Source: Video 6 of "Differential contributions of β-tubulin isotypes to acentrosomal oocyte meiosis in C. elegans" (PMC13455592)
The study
C. elegans oocytes build meiotic spindles without centrosomes, from microtubules that normally contain two β-tubulin isotypes, TBB-1 and TBB-2. The authors use strains engineered to make only one isotype, with fixed and live imaging, to ask what each contributes to the spindle and to chromosome segregation.

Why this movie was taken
It is the TBB-1-only example in a live-imaging set that also has a control (Video 4) and a TBB-2-only oocyte (Video 5). In this strain the tbb-2 gene is edited to code for TBB-1, so TBB-1 is made from both loci. The oocyte is filmed in utero in an immobilised adult hermaphrodite at 20 °C on a spinning disk confocal, to follow meiosis I. Green: GFP::TBA-2 (α-tubulin, microtubules). Magenta: mCherry::H2B (histone, chromosomes). Single panel; each frame is a maximum projection of a z-stack with 2 µm steps, 12 s apart, 124 frames. No clock is printed. Scale bar 5 µm.

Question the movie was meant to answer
How do the microtubules and chromosomes of an oocyte with only TBB-1 change in shape, position and timing during meiosis I?

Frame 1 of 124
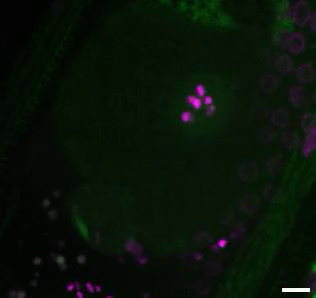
This is a *C. elegans* oocyte inside a living hermaphrodite, near the start of meiosis I. It should carry six bivalents, each a pair of homologous chromosomes held together by a crossover. Oocytes lack centrosomes, so in normal ones microtubules assemble around the chromosomes after nuclear envelope breakdown. Motors and crosslinkers then sort them into poles and a bipolar spindle, which moves to the cortex, shortens and rotates before anaphase sends half the chromosomes into a polar body. The tubulin in those microtubules is normally an α-tubulin paired with TBB-1 or TBB-2. Here TBB-1 is the only one of these two isotypes, so the movie tests whether it alone can support assembly, positioning and segregation on a normal schedule.

At this moment no spindle exists. H2B marks compact, separate bodies, about five or six with some overlapping in projection, as expected of condensed bivalents not yet gathered by microtubules. GFP::TBA-2 forms only a faint, fibre-free haze around them, roughly the size of the oocyte nucleus. This probably means soluble tubulin is entering the nuclear space as the envelope breaks down or becomes permeable, though one frame cannot time that. The chromosomes still lie away from the cortex. Bright H2B spots outside the oocyte belong to other cells, some probably sperm.

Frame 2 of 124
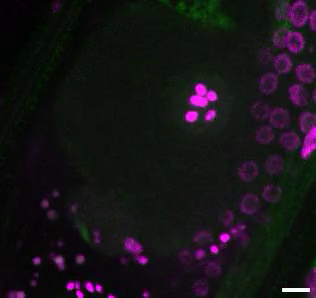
The oocyte has still not built a spindle. Twelve seconds on, GFP::TBA-2 remains a weak, fibre-free haze around the chromosomes, so TBB-1-containing tubulin is present there but has formed no microtubule bundles that can be resolved.

The bivalents remain condensed and loosely clustered, and several shift by roughly a micrometre in different directions. Two neighbours on one side move apart, while another body moves inward. Because they do not move together, whole-oocyte drift cannot fully explain this. They are probably jostling freely, or being nudged by microtubules too sparse to see, although a change in the depth sampled could add to the effect. Five bodies are distinct, and the elongated one is probably two overlapping bivalents, which would give the expected six.

H2B brightens in every nucleus at once, including the ring-shaped ones beside the oocyte, so this is a change in imaging rather than chromosome condensation. Those rings are probably germ cell nuclei, with chromatin surrounding a large nucleolus.

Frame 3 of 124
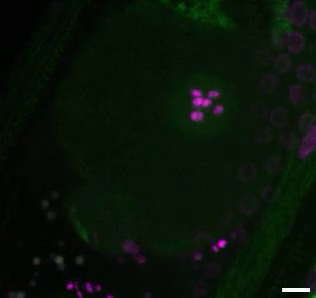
The oocyte is still between nuclear envelope breakdown and spindle assembly, with its chromosomes not yet captured by any visible array. Six H2B bodies can now be told apart because the elongated body resolves into two neighbours, supporting the earlier guess that it was two overlapping bivalents. The oocyte therefore appears to have its full set. At least two bodies look two-lobed, probably the paired homologues of a bivalent seen side-on.

The bivalents again shift by about 1 to 1.5 µm in different directions, while nearby germ cell nuclei barely move, so the motion is within the oocyte. It leads to no common axis, which fits loose jostling better than sorting by an organised spindle.

GFP::TBA-2 forms a clearer, fibre-free disc about 10 µm across, wider than the chromosome cluster, so tubulin is concentrated throughout the former or opening nuclear space. Part of the clarity comes from H2B dimming everywhere. The tubulin signal of surrounding tissue stays level, while the excess inside the disc rises by only about 5% in 12 s. In other *C. elegans* oocytes soluble tubulin concentrates in the nuclear volume as the envelope breaks down, even without polymerisation (PMC11222656), so slow accumulation of unpolymerised tubulin is the likeliest reading here.

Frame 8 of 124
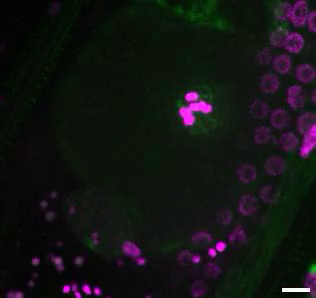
The oocyte has begun to polymerise TBB-1-containing microtubules around its chromosomes. Over this minute the even GFP::TBA-2 haze gives way to faint wisps and spots beside the bivalents, then to a loose mesh of short fibres filling about the same 9 µm region. Because texture appears without an overall rise in tubulin signal across the oocyte, this is probably real assembly. In other *C. elegans* oocytes, spindle assembly starts with a similar cage of microtubules near the disassembling nuclear envelope, and motors such as KLP-18 later sort minus ends outward. No poles or shared axis are visible here yet.

The bivalents are regrouping. One that had lain apart joins its neighbours, and the set shifts about 2 µm to one side of the mesh while nearby germ cell nuclei stay put. The new fibres may be pulling or pushing them. H2B brightens in all nuclei in the last frame, so the apparent fusion of bivalents is exaggerated.

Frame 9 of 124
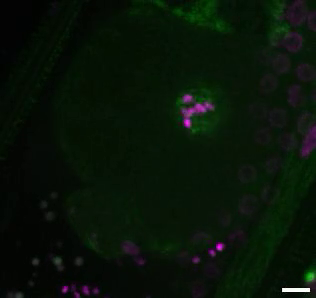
The oocyte keeps its early microtubule cage and has not yet sorted it into a spindle. GFP::TBA-2 again shows short wisps, clearest along the edge of the roughly 8 to 9 µm former nuclear region and in a patch beside the lowest bivalent, with a weaker mesh between them. The texture persisting into a second frame supports real polymerisation of TBB-1-containing microtubules. Tubulin in the region also gains about 8% in these 12 s while the surrounding tissue stays level, so the cage is probably still growing, although signal alone does not separate polymer from soluble tubulin.

The bivalents remain separate units: as H2B dims in all nuclei, the fused-looking mass resolves into a beaded row, with one body apart on either side. They move by less than a micrometre and stay on the same side of the cage, so the earlier regrouping has held for these 12 seconds. Microtubules may be holding them there, but the row is probably not a metaphase plate, since no poles flank it.

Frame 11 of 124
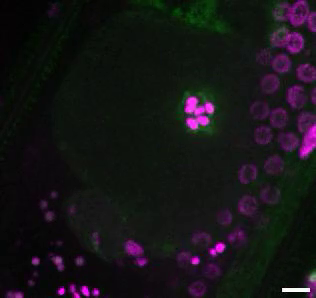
The oocyte is still remodelling its chromosome array inside the early microtubule cage, without a bipolar axis. The beaded row breaks up within 24 s: one bivalent leaves it and moves about 2 µm to join the lowest one, and the outer bivalents shift slightly inward. This supports the earlier view that the row was not a metaphase plate. About six bodies now form a rounded cluster that has come back to the middle of the cage, although H2B brightens in every nucleus, making them look larger and closer together.

GFP::TBA-2 fibres now surround this cluster, with small tufts at its corners. The cage itself has not yet drawn in: it remains about 8 to 9 µm across, while its tubulin signal rises by nearly 20% in 24 s against level surrounding tissue. The oocyte is therefore probably still adding TBB-1-containing microtubules, and the chromosomes are moving within the cage rather than being squeezed by it. The tufts could be minus ends starting to gather into several poles, but that remains a guess.

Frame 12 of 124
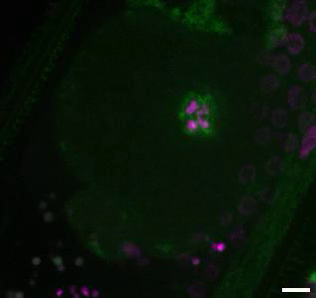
The oocyte keeps its chromosomes inside a microtubule cage that still has no spindle axis. GFP::TBA-2 now shows a net of short fibres around the bivalents and strands in the gaps between them, so TBB-1-containing microtubules probably contact chromosomes from several sides. H2B dims in all nuclei, which uncovers fibres that its glare had hidden 12 s earlier, while tubulin in surrounding tissue stays level. Total tubulin in the cage hardly changes over this step, so the accumulation of the previous minute seems to be levelling off.

The cage is still about 7.5 by 8.5 µm, at most slightly narrower in one direction. A small tubulin focus sits on one flank, and the corner tufts persist. These could be gathering microtubule ends, but no opposed pair dominates.

The bivalents keep nearly the same arrangement. One outer body lies up to about 1 µm closer to its central neighbour, which is too little to show directed congression.

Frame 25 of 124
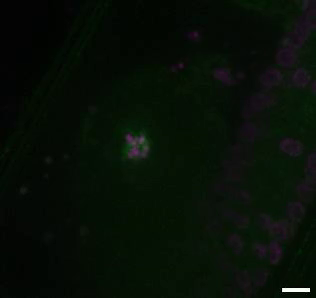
The oocyte is gathering its chromosomes into a tighter array as it is itself moved through the gonad, probably by ovulation. Over the first 50 s or so, while neighbouring nuclei barely move, the bivalents draw together and the GFP::TBA-2 cage shrinks from about 8 to 6 µm without losing total signal in proportion, so this compaction is real. The array then looks elongated, about 7 by 4 µm, with fibres among the chromosomes. TBB-1-containing microtubules are probably being bundled and sorted, though tilting could also give this shape.

From about 4 min the oocyte changes shape and slides past its neighbours, carrying the chromosomes roughly 10 µm in 24 s toward the side where sperm had lain. A few irregular H2B bodies, mostly larger than sperm, now lie behind its trailing end and are probably sheath or spermathecal nuclei. Sheath contraction pushing the oocyte into the spermatheca would explain this. Part of the array briefly drops out of the sampled depth, so its apparent shrinkage is not chromosome or microtubule loss.

It reappears as about six bivalents in a 5 µm cluster with tubulin between them, but no clear opposed poles. Its displacement cannot yet be called spindle migration to the cortex.

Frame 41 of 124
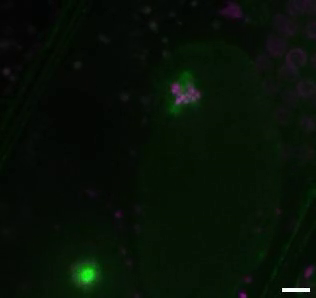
The oocyte now seems to be organising its microtubules toward two poles, the first convincing step away from the cage. Over about 3 min, GFP::TBA-2 tufts at several corners give way to two stronger masses, one broad and one narrow, on opposite sides of the chromosomes, with the array about 7–8 µm long. The bivalents spread into an uneven band between them, with one lagging outside it. TBB-1-containing microtubules can therefore be sorted toward bipolarity. Minus-end gathering is probably still incomplete, since the poles are blunt and a weaker side tuft remains. Homologues have not separated.

The oocyte tapers at one end, then rounds into an oval with sperm-like H2B spots alongside, supporting ovulation. Its chromosomes near the rounded end, from roughly 13 to 9 µm away, so cortical migration may have begun, although cell reshaping contributes.

The intense tubulin focus outside the oocyte is probably a centrosome or spindle in a neighbouring embryo, brought into view by the field shift.

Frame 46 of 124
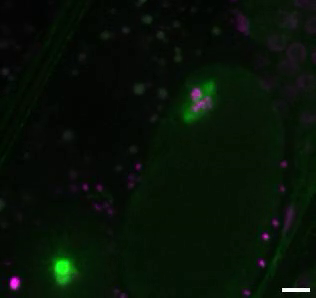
The oocyte has now sorted its TBB-1 microtubules into a recognisably bipolar spindle. The side tuft noted earlier fades into the array, and GFP::TBA-2 gathers in two opposed, still blunt poles joined by fibres beside the chromosomes. The spindle stays about 9 µm long, so it has become better ordered without much lengthening. Its tubulin signal rises by about 40% in the first 24 s, while the oocyte cytoplasm changes by less than a tenth. The sampled depth then seems to jump, when many sperm-like H2B spots appear abruptly, but spindle signal scarcely steps there. Microtubule gain or bundling is therefore a likely cause, although the spindle rising into better focus could add to it.

The bivalents separate into an oblique row and a compact body about 2 µm away on the cortical flank. They hold this arrangement for about 40 s. The offset is largely sideways and uneven, so this is probably incomplete congression rather than anaphase.

The spindle lies roughly parallel to the nearby side cortex, with chromosomes now about 6 µm from the oocyte's rounded end. That end itself shifts inward, so cell movement accounts for much of the approach. Sperm along both flanks support passage through the spermatheca.

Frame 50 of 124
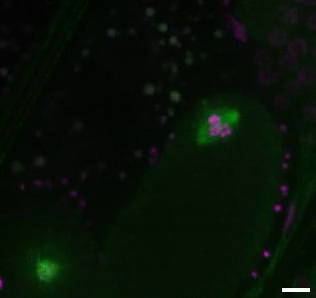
The oocyte keeps its TBB-1 spindle bipolar while its chromosomes settle into a more continuous band across it, probably late congression. The compact bivalent on the cortical flank was set apart from an oblique row. Over 48 s that row shortens into a beaded cluster touching it, and the combined array now lies across the pole-to-pole axis. Tilting of the spindle could contribute. Homologues have not separated toward the poles, which supports the earlier view that the offset was not anaphase. The chromosomes facing the cell interior have little GFP::TBA-2 beyond them, so they still bulge from the spindle's side.

The spindle stays about 9 µm long with blunt poles, so pre-anaphase shortening has not begun. Its axis turns by roughly 20°, but the flanking cortex tilts the same way, making cell reshaping a likely contributor to this turn. The oocyte's rounded end and spindle together advance about 5 µm, fastest in the last 12–24 s, while sperm slide the opposite way. This fits continuing spermathecal passage, with little net approach of the spindle to the cortex.

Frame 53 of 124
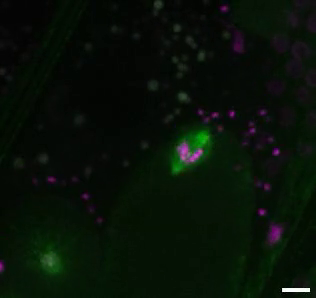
The oocyte is tightening its TBB-1 microtubules into a cleaner bipolar spindle while its chromosomes have yet to form a simple plate. GFP::TBA-2 now outlines a lens shape, with the pole facing the cell interior drawn to a point. Microtubules also extend past the inner chromosomes, which previously bulged from the spindle's side.

Within 36 s, the compact bivalent and beaded row become a V of two joined arms. One crosses the spindle obliquely, but the other runs nearly along its axis, which weakens my earlier reading of a band settling across it. The V could be uneven congression or a tilted ring of bivalents. Anaphase is unlikely, since the arms do not face opposite poles and the spindle has not shortened from 8–9 µm.

The rounded end and spindle travel another 5–6 µm together, and sperm now crowd around and behind that end, consistent with spermathecal passage. The spindle axis turns about 15°, probably at least partly with the reshaping cell, leaving one pole close to the cortex.

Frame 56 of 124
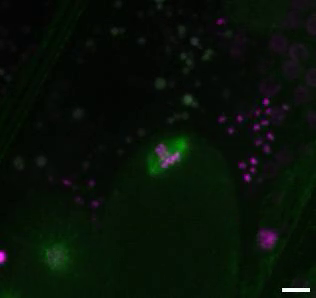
The oocyte holds its TBB-1 spindle in a bipolar, pre-anaphase state while its chromosomes still fail to settle into one plate. Over 36 s the V of H2B opens into a T: a beaded row of about 3–4 µm lies nearly along the spindle axis on its inner side, and a compact arm projects from it toward the cortical side. The row's persistence makes it less likely to be a passing congression step, though a tilted ring of bivalents could still give this outline. The arms face opposite sides of the spindle rather than its poles, so homologues are not visibly segregating.

The spindle remains roughly 9–10 µm long, without clear shortening. Its inner pole becomes blunt again, so the sharpening I described earlier was not stable, or reflected tilt.

The oocyte end and spindle shift sideways together, the spindle by nearly 4 µm, mostly in the first 12 s and then almost stopping. Ovulatory movement is probably pausing, with little independent spindle migration or rotation.

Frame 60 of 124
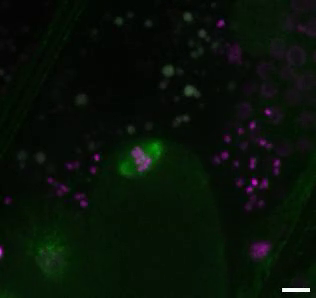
The oocyte now brings its chromosomes into one band across the TBB-1 spindle, the best metaphase-like alignment so far. Over 48 s the row lying along the spindle axis shortens and splits into two clumps, which regroup with the cortical-side arm. They end as a lumpy band about 4–5 µm long, nearly perpendicular to the axis, with GFP::TBA-2 massed on both sides. Microtubule forces along the axis are probably drawing bivalents toward the middle, although a spindle rolling about its long axis could also turn a tilted ring edge-on. Either way, my view that the persistent row argued against ongoing congression now looks too strong.

The spindle stays about 9 µm long with blunt poles and no separated chromosome sets, so shortening and anaphase have not visibly begun. The ovulatory pause was brief: after 12 s, the oocyte end and spindle resume shifting sideways together, by about 5 µm. The axis tilts roughly 10° closer to parallel with the cortex, showing no pole-first rotation yet.

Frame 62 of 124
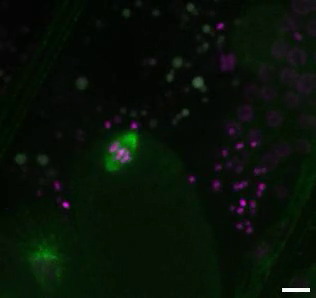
The oocyte holds its metaphase-like alignment while its whole TBB-1 spindle turns, so microtubules and chromosomes are behaving as one connected structure. The spindle axis rotates steadily by about 20° over 24 s, and the H2B band turns with it, staying nearly perpendicular to the axis with GFP::TBA-2 massed on both sides. This makes a chance view of an unaligned array less likely, although a tilted ring remains possible.

The bivalents now show more gaps: one clump on the cortical side sits slightly apart from a larger, lobed clump. Because these lie side by side across the spindle, they are not homologue sets moving toward opposite poles.

The oocyte end keeps sliding sideways, carrying the spindle about 3–4 µm, and two sperm come to lie just beyond it. The turn is probably due largely to cell movement along the curved cortex; dynein-driven rotation is not needed to explain it. Spindle length, about 8.5–9 µm, changes too little to separate shortening from tilt.

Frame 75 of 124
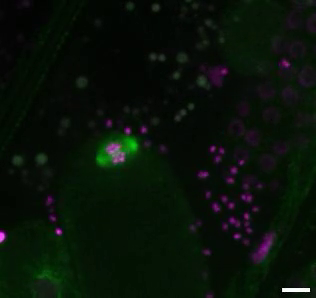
The oocyte holds a metaphase-like TBB-1 spindle for another 2.6 min, turning it beneath the cortex without starting anaphase. The spindle rotates about 25° while its centre shifts less than about 1 µm. Net transport of the oocyte's rounded end therefore explains less of the turning than I suggested last time, although that end is still reshaping. Independent rotation is possible, but the axis becomes more nearly parallel to the tip cortex, the opposite of the pole-first rotation that precedes anaphase in other *C. elegans* oocytes.

The bivalents gather into two lobed groups with a gap between them, where a GFP::TBA-2 strand runs roughly along the spindle axis, clearest midway. The groups lie side by side across the axis, so this is not homologue separation. Microtubule bundles probably run alongside the bivalents, as in normal oocytes, and part them laterally. The gap partly closes and reopens, so positions remain fluid.

The spindle stays 8–9 µm long, without sustained shortening.

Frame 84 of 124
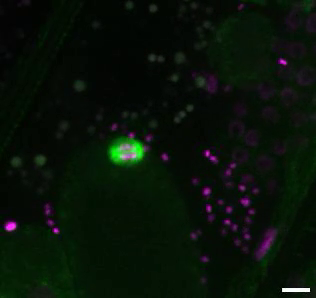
The oocyte has probably begun the spindle shortening that precedes anaphase I. Its TBB-1 spindle holds near 8.5 µm for the first 48 s, then contracts to about 6.5 µm over the last minute while staying about 5 µm wide, the first sustained shortening. GFP::TBA-2 becomes denser inside it without brightening in surrounding tissue, as expected if microtubules are packed into a smaller volume. Tilt into the depth of the stack could contribute to the shorter outline. In other *C. elegans* oocytes, shortening depends on APC/C activation.

The bivalents resolve into two lobed rows lying along the axis, with a tubulin strand between them. This supports lateral microtubule bundles running between bivalents whose homologues probably face opposite poles. The lobes may reflect homologues starting to part, but no two sets have moved poleward.

The spindle also turns about 25°, leaving it nearly parallel to the tip cortex, so pole-first rotation is not visible despite the shortening.

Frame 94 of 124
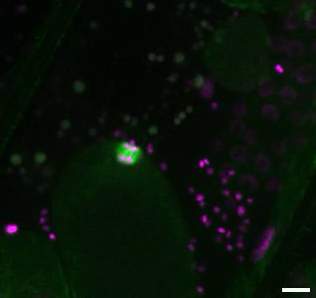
The oocyte has probably turned its TBB-1 spindle pole-first and begun anaphase I. Over 2 min the spindle contracts from about 6.5 to 4.5 µm and becomes nearly round, mostly in the first 24–36 s. This supports the earlier reading of pre-anaphase shortening, although a spindle tilting in depth would also look rounder.

The two H2B rows tilt and dissolve into a compact, beaded cluster, which then resolves into one set beside the cortex and one facing the interior, about 2–2.5 µm apart. Such sets could be mistaken for the earlier parallel rows, but those lay well inside the spindle, whereas these sit near opposite edges with GFP::TBA-2 between them. Homologues have therefore probably separated toward the poles, after cohesin cleavage that this movie cannot show. In other *C. elegans* oocytes, dynein drives this rotation.

GFP::TBA-2 thins outside the chromosomes while the oocyte cytoplasm brightens slightly, possibly as pole microtubules disassemble and release tubulin. No polar body has formed.

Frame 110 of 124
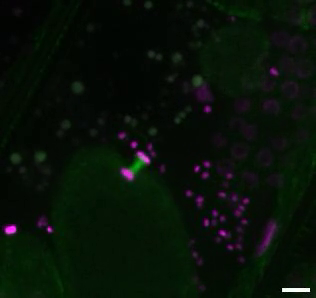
The oocyte drives its homologues apart in anaphase I and begins reshaping its cortex to make a polar body. Two compact, similar-sized H2B sets move from about 2 to 4 µm apart in this 3.2 min interval. They separate fastest in the first 1.4 min, at about 1 µm per minute, and then slow to roughly a third of that. This confirms the earlier call of anaphase, and no lagging chromosome is visible between them.

GFP::TBA-2 disappears from the outer faces of the chromosomes and remains only between them, so pole microtubules are no longer available to pull. In other *C. elegans* oocytes, ablation shows that the central spindle, not the poles, provides the main separating force by pushing (PMC5684144), so TBB-1 microtubules probably do so here. At its middle this array narrows from about 2.5 to 1.3 µm, consistent with bundling and loss of peripheral microtubules.

The axis turns, then partly swings back, keeping one set at the cortex. The oocyte edge now dips beside the spindle, leaving that set protruding. Contractile-ring ingression is likely, though membrane is unlabelled and abscission is not visible.

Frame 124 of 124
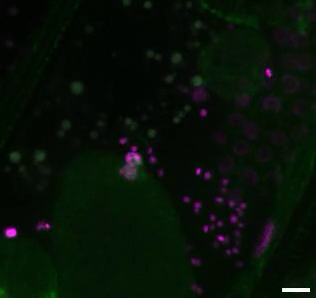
The oocyte finishes anaphase I and begins regrouping its chromosomes, probably for meiosis II. Over the first 1.4 min the two sets move from about 4 to 5.7 µm apart, faster again than just before, while GFP::TBA-2 between them narrows to a thread about 1 µm wide and fades. The thread is at first stronger near the outer set, but then its middle disappears, leaving a tuft of tubulin on the facing side of each set while they are still about 5 µm apart. The TBB-1 central spindle is therefore probably disassembling from its middle after driving separation, perhaps where the polar-body ring constricts it, although bending out of the sampled depth could also open this gap.

Once the thread has parted, the sets close from about 5.5 to 3 µm within 36 s, then lie side by side about 2.3 µm apart. Loss of this strut, with the cortex relaxing, could let them approach, although an axis tilting in depth would also shorten the gap. Each compact H2B plate loosens into a beaded cluster, and tubulin now overlaps both. New microtubules are probably assembling around individual chromosomes, but no meiosis II spindle is resolved.

The outer set sits beyond the oocyte's tubulin outline, supporting extrusion of a polar body; abscission remains unproven. TBB-1 alone has thus supported bipolar assembly and two-way segregation with no visible laggards; only comparison with the control can judge its timing.

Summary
Without centrosomes, this oocyte builds its spindle from TBB-1 microtubules assembled around the bivalents. At 0 min about six bivalents lie in a fibre-free tubulin haze. Tubulin accumulates there for about 2 min while the rest of the tissue stays level, and a microtubule cage forms by 1.4 min. It tightens from about 8 to 6 µm between 2.2 and 3 min, as motors and crosslinkers probably bundle its fibres. From about 4 min the oocyte appears to be ovulated, which carries the array along and contributes to its approach to the cortex. Two blunt poles emerge by 8 min and a recognisable bipolar spindle by 9 min. Chromosomes stay unevenly arranged until a metaphase-like band forms at about 11.8 min. The roughly 9 µm spindle shortens from about 15.4 min, reaches 4.5 µm by 18.6 min and probably turns pole-first. Two chromosome sets are first distinct at about 18 min. Tubulin leaves the poles but persists between the sets, consistent with central-spindle pushing (PMC5684144), which carries them 4 µm apart by 21.8 min and 5.7 µm by 23.3 min. The central array then parts in its middle, and by 24.6 min the sets lie closer, one apparently in a forming polar body.

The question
The movie answers this partly. TBB-1-only microtubules change from cage (frames 8–12) to blunt bipolar spindle (41–50), then shorten (78–94) and become a narrowing central array (94–117) that parts in its middle (118–121). Chromosomes pass from scattered bivalents (1–3) through uneven arrangements (46–56) to a band (60–62) and two lateral groups (64–84), then form two similar-sized sets without visible laggards (92–118). First fibres to separating sets takes about 17 min, and recognisable bipolarity to separating sets about 9 min. In the single control oocyte (Video 4) the same steps take about 21 and 12–13 min, and in the TBB-2-only oocyte (Video 5) fibres to separation takes about 16 min. Control oocytes elsewhere vary by 66% in the duration of meiosis I (PMC7328010), so these examples show no delay but cannot establish a difference in speed. Cell movement confounds cortical migration, and projection makes tilt and rotation uncertain. The start of envelope breakdown and completed abscission are not seen.

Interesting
1. Shortening starts before pole-first rotation: at frame 84 the spindle is about 6.5 µm long yet nearly parallel to the cortex. The control does the same, shortening from about 7.5 to 6 µm before its axis swings, so the order is probably shared rather than specific to TBB-1. Confidence is moderate, because of depth tilt. Measure three-dimensional length and angle in all three strains, with labelled poles and membrane.

2. Bivalents lie off-axis or in V- and T-shaped arrays for nearly 3 min after bipolarity (frames 46–56). The control instead spends several minutes as a three-pronged spindle before becoming bipolar. Here lateral microtubule bundles may be slow to align bivalents in an early bipolar spindle, or a tilted ring may mimic this. Confidence is low to moderate. Use finer z-steps, track individual bivalents and compare isotypes.

3. The central array parts in its middle while the sets are about 5 µm apart, leaving a tuft at each (frames 118–121). In the control and TBB-2-only oocytes it remains a continuous rod until the sets draw together. TBB-1 microtubules may be less stable or less well bundled there, or the rod may have bent out of the sampled depth. Confidence is low, with one oocyte each. Film more oocytes with finer z-steps, a membrane marker and a central-spindle protein. The later approach of the two sets occurs in all three movies, so it is probably a normal step.

